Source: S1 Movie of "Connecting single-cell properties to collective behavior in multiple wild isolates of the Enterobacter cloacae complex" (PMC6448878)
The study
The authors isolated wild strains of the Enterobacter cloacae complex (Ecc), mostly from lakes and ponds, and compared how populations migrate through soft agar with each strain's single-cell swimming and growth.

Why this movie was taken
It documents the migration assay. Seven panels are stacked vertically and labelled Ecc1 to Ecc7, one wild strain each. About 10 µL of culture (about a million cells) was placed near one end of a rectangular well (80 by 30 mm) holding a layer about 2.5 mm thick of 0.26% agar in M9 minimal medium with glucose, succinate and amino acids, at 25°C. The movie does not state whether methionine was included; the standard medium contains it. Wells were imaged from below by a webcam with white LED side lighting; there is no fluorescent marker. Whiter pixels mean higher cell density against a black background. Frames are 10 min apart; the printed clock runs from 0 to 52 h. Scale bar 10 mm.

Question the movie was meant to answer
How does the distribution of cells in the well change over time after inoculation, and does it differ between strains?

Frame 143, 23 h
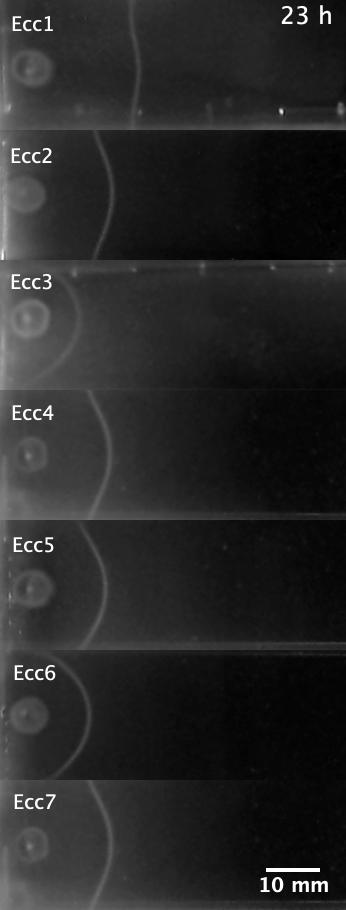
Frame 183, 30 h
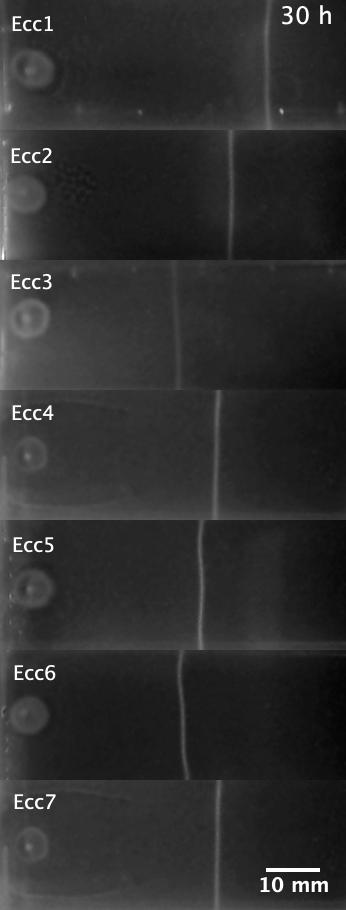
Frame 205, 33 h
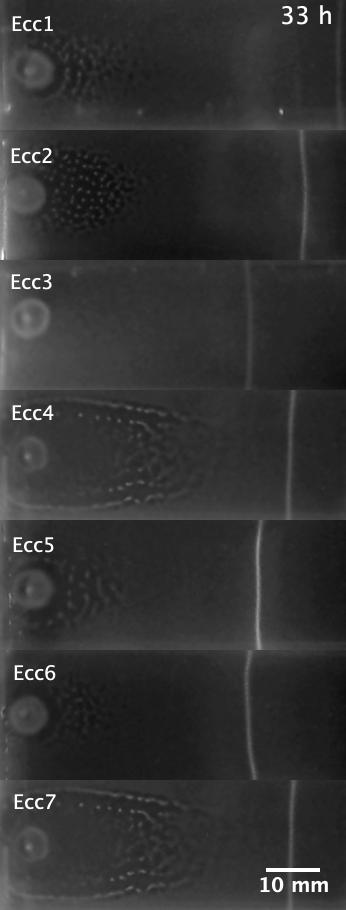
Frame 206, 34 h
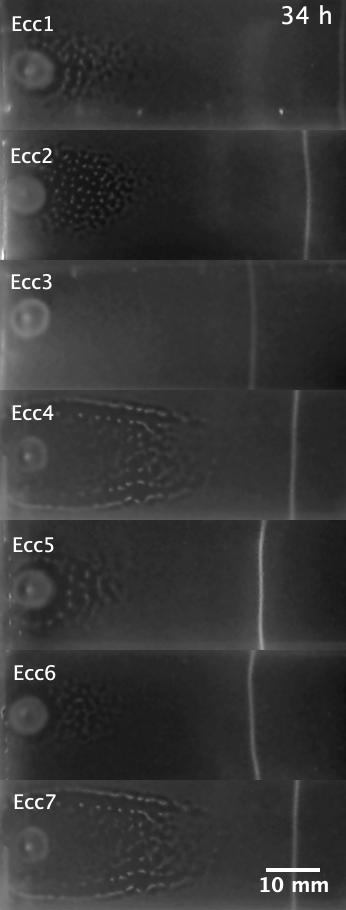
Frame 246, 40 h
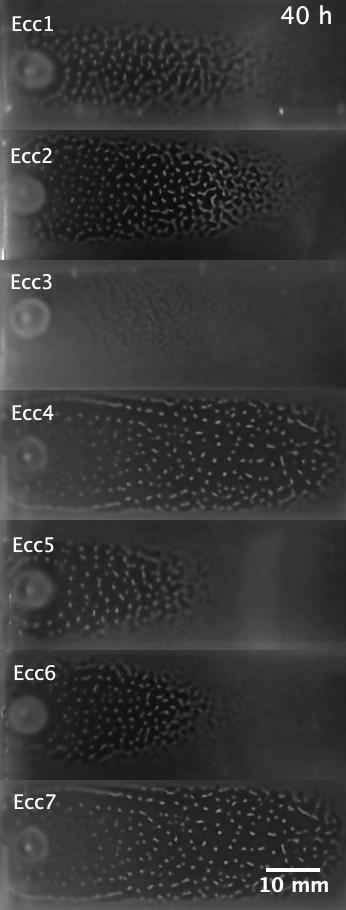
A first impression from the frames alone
Ecc4 starts clumping along its walls and away from the inoculum, the reverse of the other strongly clumping strains. Frames: from about 29-31 h Ecc4 cells form long lines beside both side walls. At 33 h the lines and first spots outline a bullet shape whose strongest part lies well down the well, while the middle near the disc is nearly smooth and later carries only faint spots. In Ecc2, Ecc5 and Ecc6 clumps appear beside the disc on the midline and the walls lag by hours. Established: a self-attraction instability starts wherever density, secretion or chemotactic sensitivity first crosses a threshold. Inference: in Ecc4 the threshold depends on something that varies across the well (oxygen, agar depth, or density where the ring met the walls), with the opposite sign from Ecc6. The early contour may mark a chemical front rather than a cell front. One well per strain means a well effect is possible.

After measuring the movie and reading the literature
One well clumps along its sides first
In one of five bacterial wells that could be scored, cells left behind a migrating band clump first near the sides and only hours later in the middle near the starting spot; but the movie shows this one well twice, as Ecc4 and as Ecc7, so which strain does this is unknown.

The main limit comes first. The side-first order is seen in one well, that well appears in the movie under two strain names, and no replicate, swapped well or chemical map exists. The cause is therefore untested.

What is seen is solid. After the band of swimming bacteria has crossed, the cells left behind gather into clumps. In four of five scoreable wells (Ecc1, 2, 5, 6) clumps begin in the middle; in one, labelled Ecc4, they begin at the sides. Eleven millimetres from the disc Ecc4 clumps at 29.8 h on the upper side, 33.0 h on the lower and 35.0 h in the middle. Scanning every row from 11 to 22 mm, the earliest is a side row in 4 of 4 columns of Ecc4 and a middle row in 16 of 16 columns of the other four wells. Different thresholds give the same near-disc order. Ecc3 was too weak to score.

Some measurements narrow the claim. The reversal ends at about 28 mm, and beyond it the middle leads again. The two sides differ by about 3 h near the disc. The lines are oblique rather than along the walls, and their elements form in place. At 11 mm the band itself is slightly fainter in the middle, so some loss of contrast there is possible, though not by 22 mm, where the sides still lead.

The larger caution is identity. The Ecc7 panel is the same recording as Ecc4: 0.98 against 0.14-0.28 for the other 20 pairs, with the moving band agreeing only at equal times. Early faint frames match less well (0.35-0.55). So there are six wells, not seven. Band speed leans to Ecc4, but the Ecc6 and Ecc2 panels disagree with their own plotted speeds, so it decides nothing.

Why the order is reversed cannot be told. A symmetrical excess of cells at the walls is not evident. I put a condition of this well at about 55% and a strain trait at about 30%; both are judgements.

The paper analyses only the band; its one picture of a well stops at 24 h, and its Discussion, Methods and supplement text do not describe the clumps. The nearest known result, PMC6098138, describes E. cloacae aggregates starting at the centre and spreading outward, in four experiments, which is the order of the other four wells. What remains new is one well with the reverse order near the inoculum. Replicating Ecc4 and Ecc7 in swapped wells, and asking the authors which strain this well held, would settle it.

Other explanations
1. Strain trait with the opposite sign to Ecc6 (first reader), about 30%. For: 4 of 4 other scoreable wells start in the middle; Ecc4 has the highest swimming fraction in Figs 2D and 3B. Against: 1 well, two labels, and the usual order returns beyond 28 mm.
2. Physical well or plate effect (depth, meniscus, drying, inoculum, medium), about 55%. For: one well; its wake is the brightest of the five measured (40.8-45.2 grey units above start against 21-41); the two sides differ. Against: both sides are affected, and no depth or drying was measured.
3. Optical masking of midline clumps, under 5%. For: the band is also weakest there at 11 mm (6.0 against 7.4 upper and 6.1 lower). Against: by 22 mm, where the sides still clump first, it is as strong as at the sides (10.2 against 10.1 and 8.9), midline brightness is level, and relative thresholds give the same order.
4. More cells at the walls: not supported as a common cause of both sides. At 28 h, 11-22 mm from the disc, the lower side is brighter (48-50) but the upper (44-45) is about equal to the middle (42-44), although the upper clumps first. Side lighting makes this a weak test.
5. Refraction or meniscus lines: unlikely. They appear at 28-29 h, are oblique, and break into spots.
6. Steeper attractant gradients at walls, as simulated in PMC3789734: could help the sides, but 4 of 4 other scoreable wells lag there.

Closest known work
Nearest: PMC6098138 (opened, passages), same medium, E. cloacae. Same: a band crosses, then aggregates form behind it. Differs: round plates, aggregates starting at the centre and moving outward; four experiments described so. That is the order of 4 of the 5 scoreable wells here. What is left as new is only the reversed order near the inoculum in one well.
- PMC8759663 (opened, passages): E. cloacae aggregates and their migration; analyses the plate centre to avoid edge effects and names agar variation, oxygen, chemoattractant and nutrient gradients as possible influences. No side-first onset in the passages read.
- PMC3789734 (opened, passages): simulations with secreted attractant; clusters sit at walls, where gradients are about twice as large, and a ring leaves spots behind. Differs: a model; the wall case starts from a uniform suspension.
- PMC12541401 (opened, passages): confined E. coli form an immotile anoxic core and a motile shell through oxygen. An analogy only.

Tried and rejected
- Ecc7 as an independent repeat: rejected, same recording as Ecc4.
- First onset table: contaminated by passage of the band; replaced by checks.
- Unaligned panel correlation gave 0.39-0.52 for Ecc4/Ecc7. An all-pairs rerun returned no value for pairs with Ecc7 because the search window was too small; a check repeats it with the known duplicate as positive control.
- Ecc3 as a comparison: rejected, too weak to score. Ecc1 was left out of the relative-threshold test; its upper window is affected by its wall and lighting.
- Repeated frames: none. Largest jumps at frames 278-279 and 222, with Ecc6 dark at 279; outside the 28-36 h window except none in Ecc4's early onset.
- Brightness as a cell-density map: too dependent on side lighting.
- Seven literature searches found no printed side-first case; several returned mostly off-topic papers, so this is weak evidence of absence.

